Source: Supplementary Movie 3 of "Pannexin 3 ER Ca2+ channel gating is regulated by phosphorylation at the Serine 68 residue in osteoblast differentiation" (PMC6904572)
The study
Panx3 can form hemichannels, gap junctions and calcium channels in the endoplasmic reticulum. The authors change one amino acid of Panx3, serine 68, to alanine (Ser68Ala) and test what this does to each channel function in cultured C2C12 cells.

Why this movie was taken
It is the Ser68Ala member of a set of three; the others show control-vector cells and cells with normal Panx3. Stably transfected cells were loaded with Fluo-4 (brighter when calcium rises) and NP-EGTA (caged calcium), then kept in calcium-free solution. A two-photon laser at 730 nm was focused on a single cell to release its caged calcium. Single panel, 512 by 512 pixels, 49 frames. Fluo-4 is shown in false colour, apparently blue for low and red for high, but no colour key is given. The target cell is not labelled; no clock or scale bar is visible, and the frame interval is not stated.

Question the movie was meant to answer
After calcium is uncaged in one cell, how does the calcium signal change in that cell and in the cells around it, when and where?

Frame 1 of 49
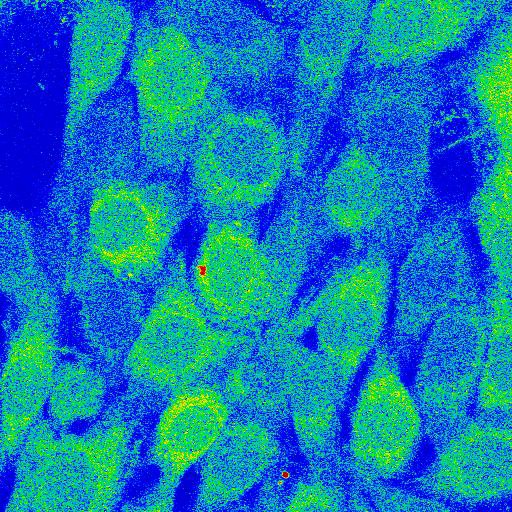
These are C2C12 cells, a mouse myoblast line that can be driven toward bone formation, packed into a nearly continuous sheet and expressing Ser68Ala Panx3. Resting cells normally keep cytosolic calcium low by pumping it out or into the endoplasmic reticulum (ER). Uncaging will raise calcium abruptly in one cell. With no calcium outside, a rise in a neighbour would have to draw on calcium or a messenger such as IP3 arriving through gap junctions, or on ATP released through hemichannels that triggers its ER stores. Normal Panx3 could serve the junctional, hemichannel or ER release step; the alanine, which cannot be phosphorylated, tests which of these need serine 68.

The sheet now looks close to rest: Fluo-4 is low to moderate in most cells, with no cell lit throughout and no gradient spreading from one cell. Several cells have a brighter ring around a dimmer centre, probably ER-rich cytoplasm around the nucleus. Because Fluo-4 is not ratiometric, differences between cells may reflect dye loading or thickness as much as calcium. One central cell has a tiny saturated spot at its edge. It could be local release at the laser focus, but a similar spot lies elsewhere, so dye aggregates are equally possible; one frame cannot identify the target.

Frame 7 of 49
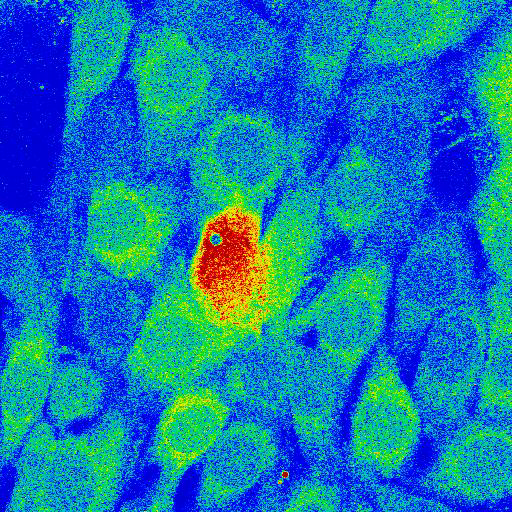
The central cell has had its calcium uncaged. It stays at rest through frame 5, then Fluo-4 jumps to near saturation within one frame interval, strongest around a small dark pit and weaker toward the far end. The pit is probably the laser focus, where dye was bleached or the cell locally damaged. By frame 7 the high signal reaches further into that weaker end, consistent with calcium diffusing through the cell, perhaps with ER release added. With no calcium outside, influx should contribute little. The earlier saturated speck was there unchanged before the flash and away from the pit, so it was not release at the focus.

In frame 7 Fluo-4 also rises in the cytoplasm alongside and in the cell below, strongest next to the target, while cells further away stay near rest. Gap-junction transfer would fit this contact-first pattern, but ATP acting nearby, or the target's own thin edge, could too. Endogenous connexins could also provide a route, so this does not yet show what Ser68Ala Panx3 conducts.

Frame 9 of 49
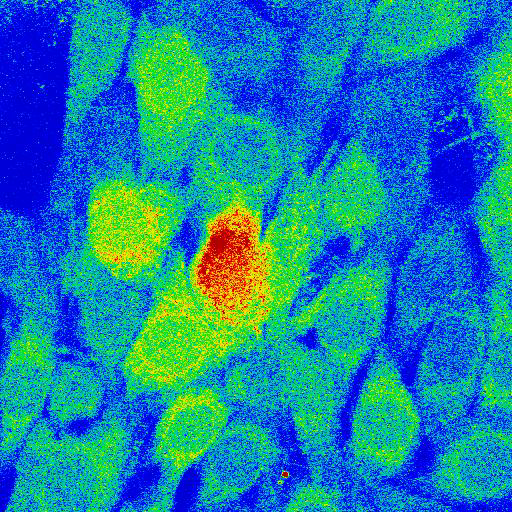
The calcium response is now spreading from cell to cell. The cell below the target rises throughout by frame 8. The cell to the left, set off from the target by a dim gap, climbs over both frames until its dim nuclear centre fills in and it outshines the other neighbours. By frame 9 three more cells have begun to rise: one beyond it toward the upper left, the dim cell just below it, and the one to the right beyond the elongated neighbour. That elongated neighbour gains little more, and the cell directly above the target stays near rest.

Calcium simply leaking down a gradient should favour contact, so the receiving cells probably release their own ER calcium, triggered by IP3 through junctions or by extracellular ATP, which raises calcium through P2 receptors in C2C12 reserve cells (PMC4422085). Responses across a gap and ahead of a touching cell fit ATP, but thin unseen processes or relay through the left cell could also explain them. Some route therefore works with Ser68Ala Panx3 present.

The target dims slightly. Its pit closes by frame 8, but the same spot then becomes one of its brightest points, so the laser may have altered dye or membranes there; local damage, itself a possible ATP source, is not excluded.

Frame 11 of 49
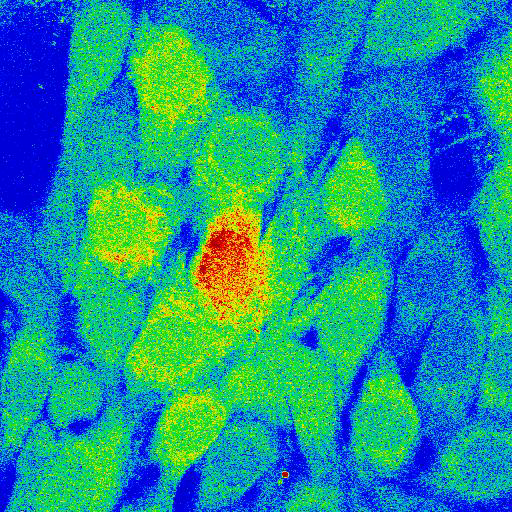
The calcium response is moving outward as a wave: outer cells rise while the first responders begin to recover. The cell to the right of the target and the dim one below the left-hand responder, already rising, climb steeply by frame 10, when the small oval cell beyond the lower neighbour joins them. By frame 11 Fluo-4 has also risen in the cell directly above the target, in cells to the lower right and in a dim strip of cells beyond the left responder, so the rising cells form a ring around falling ones; cells at the far right stay near rest. The cell above was delayed rather than skipped, yet a cell further off responded before it, so timing does not follow distance alone; sensitivity or coupling probably varies.

The left and lower neighbours have passed their peaks. In the left one the nuclear region dims while a perinuclear rim stays high, probably as pumps return calcium to the ER or expel it. The target falls slowly but remains highest, consistent with a large uncaged load. Rises this far out suggest store release in each cell rather than dilution of the target's calcium.

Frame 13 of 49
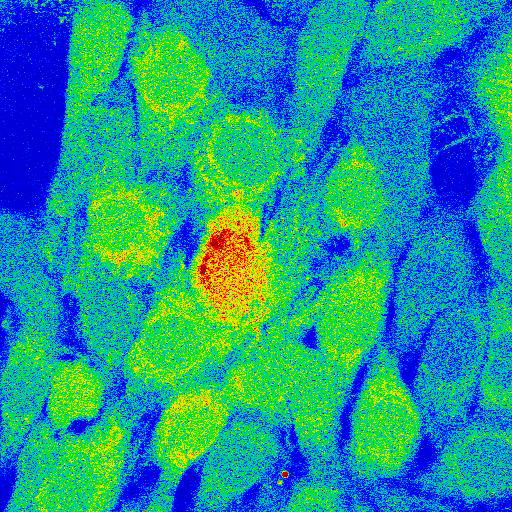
The calcium wave is still recruiting cells at its edge while the cells it reached first continue to recover. The small round cell to the lower left climbs in both frames until its whole interior is bright. The cells to the lower right rise further, and the long cells at the upper left and above the right-hand responder gain modestly. Meanwhile the cell lying between that small cell and the target is falling. Calcium flowing passively through it should not produce these opposite changes, so the late cell is probably releasing its own ER calcium after a delayed messenger (IP3 or ATP) arrives.

The left, upper-left and right-hand responders dim, mostly over their centres, leaving perinuclear rims, as expected if pumps are clearing calcium. The cell above the target gains mainly in such a rim. The target's near-saturated zone shrinks slowly, while much of the far right stays near rest, so the spread remains uneven. The Ser68Ala sheet still propagates the signal, but the route remains unresolved.

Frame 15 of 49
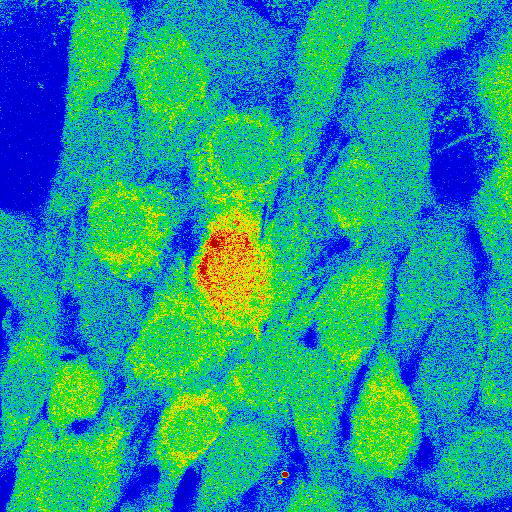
The calcium wave has now reached the far right side of the sheet. The broad cell beyond the right-hand responder gains Fluo-4 fairly evenly in both frames, and the upper of the cells below it, which had stayed near rest, follows closely; the next one down barely edges upward. Over the same interval the right-hand responder itself keeps falling, so its calcium is probably being pumped away while the next cell releases its own. These outer cells still look dim, but they started dim: the first two roughly double their displayed signal, a relative rise as large as in the early neighbours. The wave has therefore probably not simply been diluted on the way, as expected if each cell releases its own stores; low dye loading or thin cytoplasm would explain the dimness.

The pear-shaped cell at the lower right rises in frame 14 and then levels off. The left and upper-left responders decline, and the small oval cell beyond the lower neighbour now follows, dimming over its nucleus while its rim stays high. The target's near-saturated zone shrinks further, yet it remains highest, consistent with slow clearance of a large load. The spread is therefore wider than it looked, still without identifying the Ser68Ala channel's part.

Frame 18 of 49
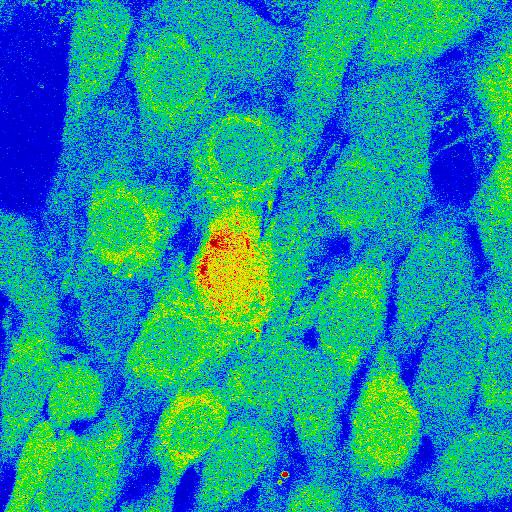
The sheet is moving from spread into recovery, with only its margins still gaining calcium. The small round cell at the lower left, which was still climbing before, has peaked and falls steadily through frame 18. The pear-shaped cell has also passed its peak and loses about a tenth of its signal, and the right-hand responder has nearly faded into its surroundings. In contrast, the large cell at the lower-left corner brightens along its outer side, and the cell beside the small oval one and the broad cells at the top gain a little. These staggered rises and falls fit each cell running its own release and clearance, rather than one shared pool draining.

In the left responder and the cell above the target, nuclei dim while sharp perinuclear rims persist. The rims may reflect slower local clearance, but dye trapped in ER or mitochondria would look similar. The target also declines, leaving its highest Fluo-4 in two patches near one margin. One sits on the speck that was there before the flash and the other where the laser pit was, so concentrated or laser-altered dye is likelier than freshly loaded organelles. Clearance therefore continues in Ser68Ala cells; the channel's own role is still unclear.

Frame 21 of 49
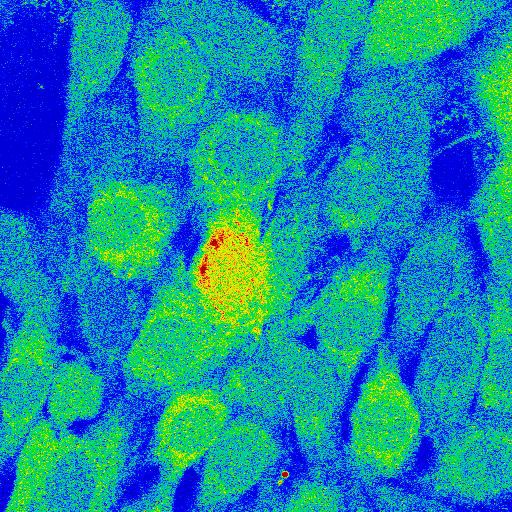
The responding cells are now mostly clearing calcium, and no second wave starts. In the cell directly above the target and in the upper-left responder, the perinuclear rim and the nucleus dim together, so the rim keeps about a quarter more signal than the nucleus. The left responder and the small oval cell keep their rims too. A rim that falls in step with the nucleus fits calcium leaving nucleus and cytoplasm together, over an unequal distribution of dye or ER-rich cytoplasm; several of these rims were there before the flash.

The pear-shaped cell and the lower-left corner cell, both late responders, now dim. The broad cell at the upper right is the exception, staying bright and perhaps gaining slightly. Such uneven behaviour argues against bleaching as the sole cause of the decline.

The target falls slowly, its saturated signal shrinking to two fixed patches along its left margin, at the old speck and the laser site, where concentrated or laser-altered dye probably holds the signal. Removal therefore works in Ser68Ala cells, but this does not isolate the mutant channel's contribution.

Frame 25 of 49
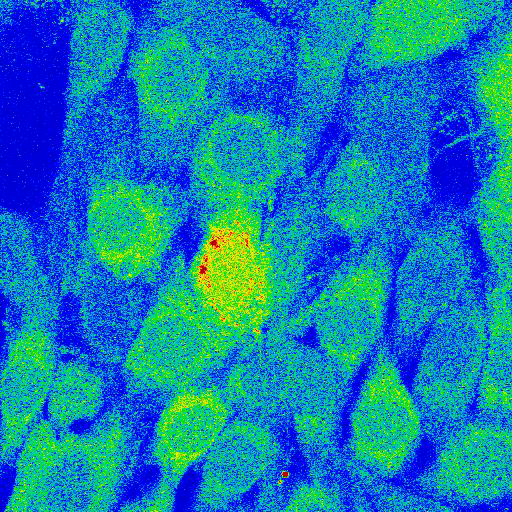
The Ser68Ala sheet continues its slow calcium clearance, with no new cell recruited and no second wave. The target's high signal recedes gradually through frame 25, while its two patches along the left margin stay saturated and fixed. Freely diffusing calcium would even out within the cytoplasm over this time, so the patches more likely mark concentrated dye at the pre-existing speck and altered dye or damaged organelles at the laser site.

The pear-shaped cell, the small round cell and the lower-left corner cell lose a little more Fluo-4. The left responder, the small oval cell and the cell above the target all keep their perinuclear rims as they dim. The broad cell at the upper right is nearly level. Pumps probably work more slowly as cytosolic calcium nears rest. The sheet also lost about 1% of its signal per frame before the flash, so bleaching or dye loss could make up part of so shallow a decline.

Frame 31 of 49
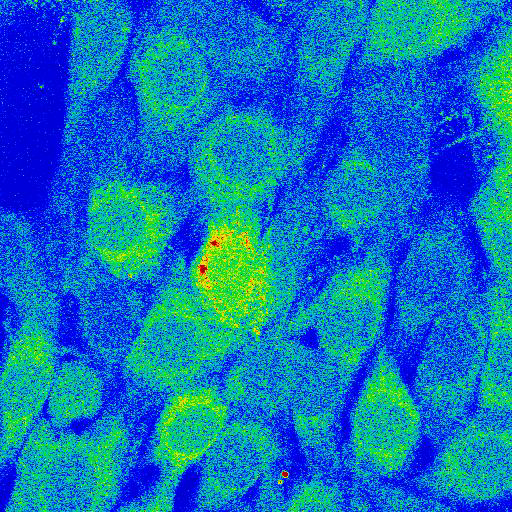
The Ser68Ala cells keep clearing calcium, slowly and without any new release or second wave. The target loses the most in absolute terms: Fluo-4 falls steadily through its interior, leaving a grainy brighter periphery and the two fixed, saturated patches. Calcium is therefore probably leaving the cytosol and nucleus, while organelles or concentrated dye hold the remaining signal; because the patches are saturated, a modest loss within them would not show.

The broad cell at the upper right, nearly level before, now dims clearly, losing about a fifth, so even this late holdout is recovering. The other responders fall too, mostly by a tenth to a fifth, about the same proportion as the target's interior, whereas bright cells at the left and right margins that never responded lose only about 2-5%. Bleaching alone should not spare those marginal cells, so the responders are probably still clearing calcium, or losing dye, alongside the target. The small oval cell and the left responder still have brighter cytoplasm around dimmer nuclei, a pattern that could now be mostly resting dye distribution. Recovery alone cannot show whether the mutant channel takes part.

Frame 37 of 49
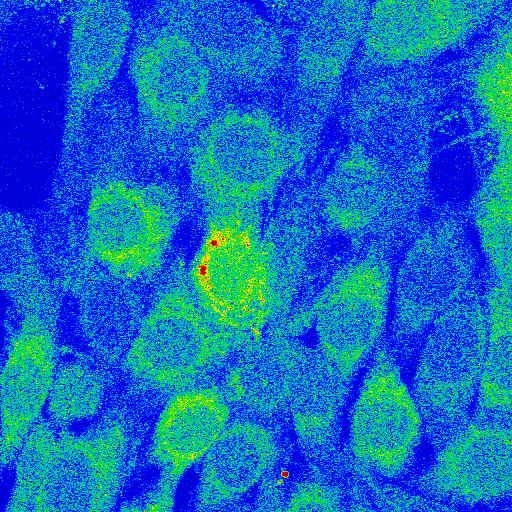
The target and the sheet around it are still dimming slowly, with no levelling off yet. The target's Fluo-4 falls gradually over the broad centre, probably the nucleus, leaving a grainy, brighter rim around it. The target thus comes to resemble the earlier responders. Nuclear calcium generally follows cytosolic calcium through the nuclear pores, so this pattern fits pumps emptying both, while ER, mitochondria or dye held in them keep the rim bright. What I called the target's periphery is probably this perinuclear zone, at least on its right side, where dimmer cytoplasm lies outside the rim.

The two patches stay fixed and saturated. The target's nucleus loses almost a fifth of its signal, but so does the upper-left responder, and the left responder and pear-shaped cell lose about a tenth. The target's fall is therefore not exceptional in proportion. Bleaching or dye loss may add to it throughout the sheet, although bright marginal cells that never responded lose only about 2%, so some real clearance probably continues. No cell starts a new rise, so nothing here suggests renewed signalling.

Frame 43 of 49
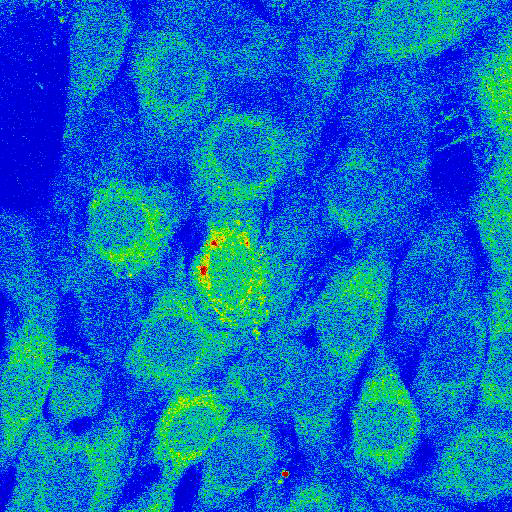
The Ser68Ala sheet shows only slow residual dimming and no new cell is recruited. The target's nuclear region dims further, while its grainy perinuclear rim and two saturated patches hold their places. This widening contrast fits pumps still lowering free calcium in the nucleus and cytosol, while ER, mitochondria or dye held in them keep the rim bright.

The same pattern sharpens slightly in other cells: the left responder, the pear-shaped cell and the cells directly above and below the target now show dimmer nuclei inside brighter cytoplasm. Several cells had such rings before uncaging, so this probably marks a return toward resting dye distribution rather than calcium newly gathering around nuclei, although a slight focus drift could also sharpen the rims.

The left responder and most others lose about another tenth, and now the marginal cells that never responded lose nearly as much. Bleaching or dye loss may therefore account for much of what remains, except in the target, which falls a little faster. The sheet settles after one wave, with nothing in these frames suggesting repeated release; how much the mutant channel contributes remains open.

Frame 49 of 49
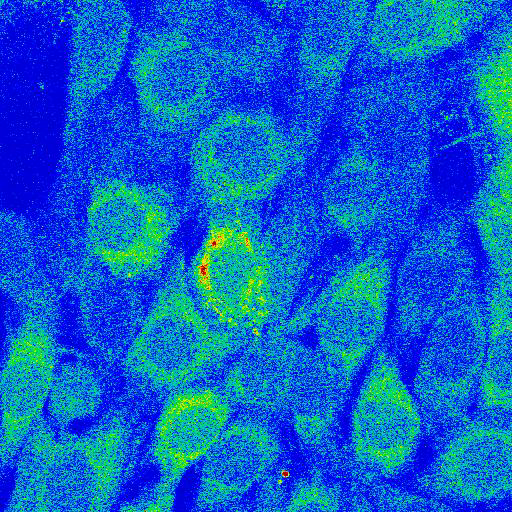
The Ser68Ala sheet has settled, with no cell starting a new rise by the end of the movie. The target's nuclear region dims slightly and ends just below its level before the flash, while its grainy perinuclear rim and two fixed patches remain the brightest cellular signal. Its free calcium is probably close to rest, with concentrated or laser-altered dye, or calcium-loaded organelles, holding what remains. The small oval cell, the left responder and the cell above the target keep bright cytoplasm around dimmer nuclei, much as before.

Overall, uncaging in one cell produced a single uneven wave, followed by fast and then slow clearance. Ser68Ala cells can therefore still pass a calcium signal without external calcium. In the companion vector movie the target rises strongly but no neighbour follows, so the spread here probably depends on the introduced channel rather than on endogenous connexins alone. In the normal-Panx3 movie a wave covers a similar share of the sheet, but neighbours rise about twice as high and stay raised far longer. Losing serine 68 therefore seems to weaken and shorten the response rather than abolish it, as far as one movie each can show.

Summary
C2C12 cells expressing Ser68Ala Panx3 begin near rest. After frame 5, uncaging raises calcium in the central target almost to Fluo-4 saturation within one frame interval. The elongated cell alongside and the lower neighbour rise from frame 7, the left cell by frame 8, and the upper-left and right-hand responders by frame 9. The cell directly above and cells to the lower right follow by frames 10-11, and the far right around frames 13-17, where dim cells still roughly double their signal. The rise moves out as a ring while cells inside it recover, so each cell probably releases ER calcium when IP3 or ATP reaches it, then pumps it away. The raised area is greatest at about frame 15 and nearly gone by frame 25, although a few marginal cells peak later. The target clears slowly through frame 49, its nucleus dimming inside a grainy perinuclear rim. There is no second wave. Of its two persistent patches, one matches the speck already present in frame 1 and the other the laser site. The frame interval is unknown, so I cannot give seconds or speeds.

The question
The movie answers when and where calcium changes clearly, but only qualitatively. The target rises between frames 5 and 6, is highest early and falls gradually to frame 49. About three quarters of the surrounding cell area responds, within about one target-cell length of the target by frame 8 and about two by frame 15. Spread is uneven: the cell above the target lags behind a more distant one. External influx is unlikely in calcium-free solution, and opposite changes in adjacent cells (frames 11-13) suggest local release, but junctional and ATP routes are not separated.

The companion movies add what serine 68 may contribute. With vector alone the target rises strongly yet no neighbour follows; a second cell that lights up near the end does not spread its signal either. With normal Panx3 the wave covers a similar share of the sheet, but neighbours rise about twice as high, and about two thirds of the cell area is still raised at frame 25, against about 2% here. Ser68Ala therefore seems to keep propagation but weaken and shorten it. This rests on one movie each, with an uncalibrated colour scale.

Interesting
The wave reaches the upper-left cell before the cell directly above the target (frames 9-11). Coupling or IP3/ATP sensitivity may differ between cells, or the left cell may relay the signal. I am fairly sure of the order, not the cause. Apyrase or P2 receptor blockers, gap-junction blockers and dye-transfer mapping would separate these.

The laser leaves a small dark pit that closes over frames 6-8, and the same spot then stays bright to the end. Soluble dye would probably refill so small a hole quickly, so local damage, a short-lived bubble or altered dye is possible. Damage could itself release ATP. The normal-Panx3 target shows a similar pit but the vector target shows none, so flash strength could confound the comparison. I am confident of the lasting mark, less so of its cause. Flashes without NP-EGTA, at matched power in all three lines, would test it.

Most cells, including the upper-left responder, finish dimmer than in frame 1, typically by about a quarter, against about a tenth in the other two movies. The signal was already falling about 1% per frame before the flash, faster than in those movies, so bleaching or dye loss may explain much of this. Cells that never responded lose about a fifth, while the upper-left responder loses half, so some calcium undershoot is possible. My confidence in it is low. A ratiometric dye, unflashed controls and a later test of ER store content would help.

